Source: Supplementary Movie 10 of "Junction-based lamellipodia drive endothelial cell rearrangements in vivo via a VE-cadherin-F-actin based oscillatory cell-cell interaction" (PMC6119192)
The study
The authors film cell-cell junctions between endothelial cells while blood vessels form in zebrafish embryos, and use inhibitors and mutants to test what F-actin, Rac1 and VE-cadherin do in junction behaviour and cell rearrangement.

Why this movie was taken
It is the Rac1-inhibitor condition of a drug experiment whose companion movies show DMSO (control) and Latrunculin B (blocks F-actin polymerization). The embryo, about 32 h post fertilization, was treated with NSC23766 from 1 h before mounting and throughout imaging (900 µM in the matching figure; the methods give 300–900 µM). It expresses VE-cadherin fused to Venus, which marks endothelial junctions. The view is a junction in the dorsal longitudinal anastomotic vessel (DLAV), where neighbouring sprouts join. Single panel, inverted contrast (dark = more VE-cadherin). Confocal stacks, presumably shown as maximum projections, 60 s apart; printed clock 00:00 to 12:00 (min:s). No scale bar visible.

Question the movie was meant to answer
With Rac1 inhibited, how do the shape, VE-cadherin distribution and position of the junction behave from minute to minute?

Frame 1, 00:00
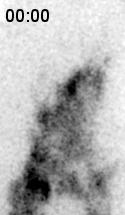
Endothelial cells from neighbouring sprouts are joining here to build the DLAV, and the junction between them is their shared grip. VE-cadherin binds its counterpart on the adjacent cell and, through catenins, couples the contact to F-actin. In zebrafish vessels, such contacts typically start as small spots, widen into rings around the overlap between cells, and lengthen as cells slide over one another and the vessel becomes multicellular. Rac1 promotes branched actin assembly, which pushes out lamellipodia. The experiment asks whether the junction still needs that activity to change shape, redistribute VE-cadherin and move. NSC23766 blocks Rac1 activation by certain GEFs, and the cells have already had it for over an hour, so this frame is not an untreated baseline.

VE-cadherin-Venus is now spread unevenly along an elongated, tapering domain. It is densest in a broad cluster at the wider end, with a smaller concentration near the tapered tip and weaker patches linking them along one flank. The opposite flank is fainter and broken, so no complete, sharp ring can be traced. The weaker signal between is probably VE-cadherin on the membrane outside dense clusters or in vesicles, though projection blur may contribute. Whether the patchiness reflects the drug, and whether the edges still move, a single frame cannot tell.

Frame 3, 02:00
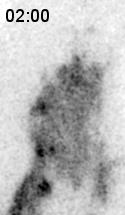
The contact is still being remodelled despite the Rac1 inhibitor: within two minutes VE-cadherin has shifted from a few large accumulations to a more diffuse pattern with smaller clusters. The dense patch near the tip disperses within the first minute, and the large basal cluster shrinks to a compact remnant beside a strand of junctional signal. Smaller foci persist or sharpen along the same flank, while the weak signal between the flanks broadens. Bleaching alone would not explain this uneven change.

VE-cadherin may be leaving clusters by lateral diffusion or endocytosis, as adhesive bonds or their actin anchorage loosen; tilting of the contact could also thin the projected signal. The leading end changes too, showing two narrow prongs at one minute and a broader, ragged front by two. These cells therefore retain some edge motion, perhaps through residual Rac1 or other actin regulators. This is fluctuation so far, not clear junction elongation, and without the control its drug dependence remains unknown.

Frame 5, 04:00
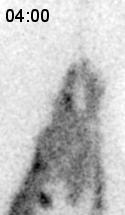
The cells pull the distal contact back and narrow it after the broader front of two minutes earlier, shrinking its outer part by about a third. VE-cadherin gathers into a dense streak there by three minutes, then shrinks to a small focus a minute later. Clustering is therefore transient and reversible, so the earlier dispersal was not the start of a steady loss. In cultured endothelium, VE-cadherin spread over a junctional lamellipodium clusters as it retracts (PMC5738342); the same may happen here. Beside the streak, a weakly labelled cleft opens into an elongated gap between two arms that nearly meet at the tip. VE-cadherin may be clearing from the middle of the overlap, or the membranes there may be separating.

A very faint, fine process runs straight ahead of the tip at three and four minutes, probably a filopodium, although a retraction fibre could look similar. The bulging flank draws inward and straightens, while the opposite flank forms a more continuous strand. Retraction or actomyosin tension could do this without Rac1-driven protrusion. The basal cluster persists and, with the flank focus, shifts slightly away from the tip, so it has so far outlasted the distal clusters.

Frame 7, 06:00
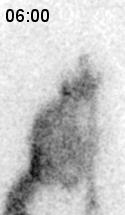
The cells are redistributing the contact rather than extending it: the flank that had straightened now bulges out at mid-length into a rounded shoulder, mostly within one minute, while its distal arm retracts and leaves a notch beside the tip. The diffuse VE-cadherin sheet fills the shoulder without a dense rim, so this could be a lamellipodium-like protrusion driven by residual Rac1 or another actin regulator, or a slackened edge spreading sideways. The tip narrows to a small prong without advancing. The faint process ahead of it is still there at five minutes but no longer detectable at six, which suits a filopodium lasting a few minutes.

Beneath the shoulder, the flank focus elongates into a dense streak, suggesting local clustering and perhaps stronger anchorage there, although edge-on membrane would look similar. The opposite flank thins to a faint, straight strand. The distal cleft shortens and then largely fills in, so any clearing or separation there was transient. The basal cluster is gone by five minutes as signal clears from the base; it may have dispersed, merged with the flank or left the view.

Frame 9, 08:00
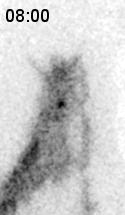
The cells still change their edges quickly, but the contact gains no clear length. The shoulder on the flank flattens into a straight slope within one minute, so whether it was a protrusion or slack membrane, it did not become a stable extension; renewed tension along that edge could explain the straightening. The notch beside the tip fills as the distal end broadens toward that flank. A single thin spike there at seven minutes gives way to a blunt front with short prongs and a fine sideways process. These look like filopodia, which formins and Cdc42 can support without Rac1, although retraction fibres could look similar.

VE-cadherin in the flank streak spreads into a longer, less dense band along the slope, suggesting that the cluster loosened or was stretched. A compact focus appears inside the distal overlap by eight minutes, either a new cluster or an endocytic vesicle. The diffuse sheet draws away from the opposite strand, reopening a weakly labelled gap lower down than the earlier cleft.

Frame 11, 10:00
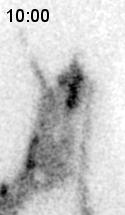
The cells spread the distal contact and then pull it back within two minutes, so they can still form a broad edge under the inhibitor but do not hold it. By nine minutes the tip has widened into a diffuse VE-cadherin sheet reaching the opposite flank, and the compact distal focus has gone, whether as a dissolved cluster or a vesicle that moved away. A minute later the sheet has shrunk by about a fifth: a notch splits the tip, and VE-cadherin is packed into a dense streak on the opposite side. This repeats the order at two to three minutes, a broad sheet and then a distal streak. It fits cadherin clustering as a junctional lamellipodium retracts, as described in cultured endothelium (PMC5738342), although membrane folding or turning edge-on could look similar.

The fine process beside the notch now looks thicker and reaches farther, favouring a filopodium, although edge retraction could also leave a fibre. Along that flank, the cadherin band condenses into a patch as the edge bends, then resolves into two foci. Another focus lies near the base, cut by the margin of the view, so it may have moved into sight rather than formed. The tip gains no net length.

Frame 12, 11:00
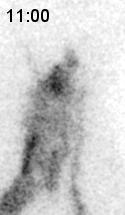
The cells loosen the distal VE-cadherin cluster within a minute, and the tip changes shape again without a clear advance. The dense streak becomes a softer, granular patch, about half as large, nearer the flank that carried the fine process. The contact shifts that way by about a tenth of its width, perhaps through tissue drift, but the patch moves roughly twice as far, so cadherin or its membrane was rearranged locally. Relaxed tension could let clustered cadherin spread, or a fold seen edge-on may have flattened.

The notch fills as the two distal parts rejoin into one sloping edge, with a small knob at the tip. The fine process fades to a trace, which suits a retracting filopodium but does not rule out a retraction fibre.

Lower on that flank, the two foci become one continuous dense streak, as at six minutes, so this edge repeatedly concentrates cadherin. The basal focus is no longer seen; because it lay at the margin and the contact shifted toward that side, it may simply have left the view. A granular inner band forms beside the weakly labelled gap.

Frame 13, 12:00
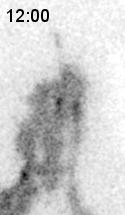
The cells spread the contact sideways again and disperse its large distal cadherin patch, while the body of the tip draws back slightly. The patch gives way to a diffuse sheet with one small internal focus and a second on the opposite flank. Cadherin has probably spread from loosened clusters into surrounding membrane, though a tilted contact flattening could look similar.

The other flank bulges into two rounded lobes, and its dense streak is reduced to a compact focus at the lower lobe's base. Weak protrusion or slackened tension could make these lobes; the remaining focus may mark a firmer anchorage. A fine spike now reaches beyond the tip's previous position, which favours a new filopodium over a retraction fibre.

Over twelve minutes, the inhibited junction keeps changing shape and clustering cadherin transiently, but its broad protrusions do not become sustained elongation. In the companion DMSO movie, also twelve minutes long, a diffuse cadherin sheet instead advances by nearly half the width of the contact. The difference fits impaired use of protrusions for elongation when Rac1 is inhibited, but one junction per condition cannot establish it.

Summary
Endothelial cells joining in the DLAV hold each other through VE-cadherin, whose link to actin lets a contact bear force and be reshaped. In growing vessels, such contacts normally lengthen as cells move over one another, and Rac1 usually drives the branched actin behind broad protrusions.

With Rac1 inhibited, this contact stayed restless. Dense VE-cadherin accumulations at 00:00 gave way to a broader, more diffuse pattern by 02:00. The distal contact then drew back as cadherin gathered into a streak at 03:00, which shrank to a focus as a weakly labelled cleft opened at 04:00. One flank bulged by 06:00 and straightened by 08:00. The tip widened at 09:00, then split by 10:00 around a dense cluster, which loosened at 11:00 and spread by 12:00 as the flank formed two lobes. Fine, probably filopodial, processes appeared near the tip: a faint one from 03:00 to 05:00, others from 07:00 to 11:00, and a new spike at 12:00. Contraction, adhesion turnover and remaining protrusive activity could together produce this, but none was measured. The body of the tip gained no clear length.

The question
The movie answers partly. The outline changes within a minute or two (bulge at 06:00, straight flank at 08:00, lobes at 12:00), and VE-cadherin alternates between diffuse sheets and dense clusters (02:00 to 03:00, 09:00 to 12:00). The contact moves sideways by roughly a quarter of its width, mostly after 04:00 and perhaps with tissue drift, but its front only fluctuates by about an eighth of that width and ends slightly behind its start.

Junction remodelling therefore continues under the drug, while directed elongation is not seen. In the DMSO movie, the front of a similar contact advances by nearly half its width in the same time. That is consistent with Rac1 helping to turn protrusion into elongation. The control also shows a diffuse cadherin sheet, so diffuse cadherin alone is not a drug effect. With one junction per condition, possibly at different stages, cause needs more junctions and a check of Rac1 activity. In cultured endothelium, NSC23766 lowered active Rac1 and lamellipodia frequency only modestly, at a lower dose (PMC4320108), so residual protrusion would not be surprising.

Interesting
1. Twice, a broad diffuse distal sheet (02:00, 09:00) is followed a minute later by a dense distal streak as the edge draws back (03:00, 10:00), which then loosens (04:00, 11:00). In cultured endothelium, cadherin spread over a junctional lamellipodium clusters as it retracts (PMC5738342). I am fairly sure of the redistribution, less sure of its cause, and two episodes do not establish a rhythm. Faster volumetric imaging with F-actin and myosin reporters, with and without myosin inhibition, could test it.

2. The flanks differ: one repeatedly concentrates cadherin (06:00, 08:00, 11:00), while the other is often a thin strand. The two edges may carry different tension or belong to different cell pairs. The DMSO contact also has one dense and one thin flank, so the asymmetry need not come from the drug. Confidence is moderate, because orientation affects projected density. Mosaic membrane labelling and laser cutting of each flank would help.

3. Fine processes carry weak VE-cadherin signal while broad edges fail to persist. Filopodia may continue when Rac1-dependent protrusion is impaired, perhaps probing for new contacts. Confidence is low to moderate, since retraction fibres can look alike. F-actin imaging with formin or Cdc42 inhibition would test this.

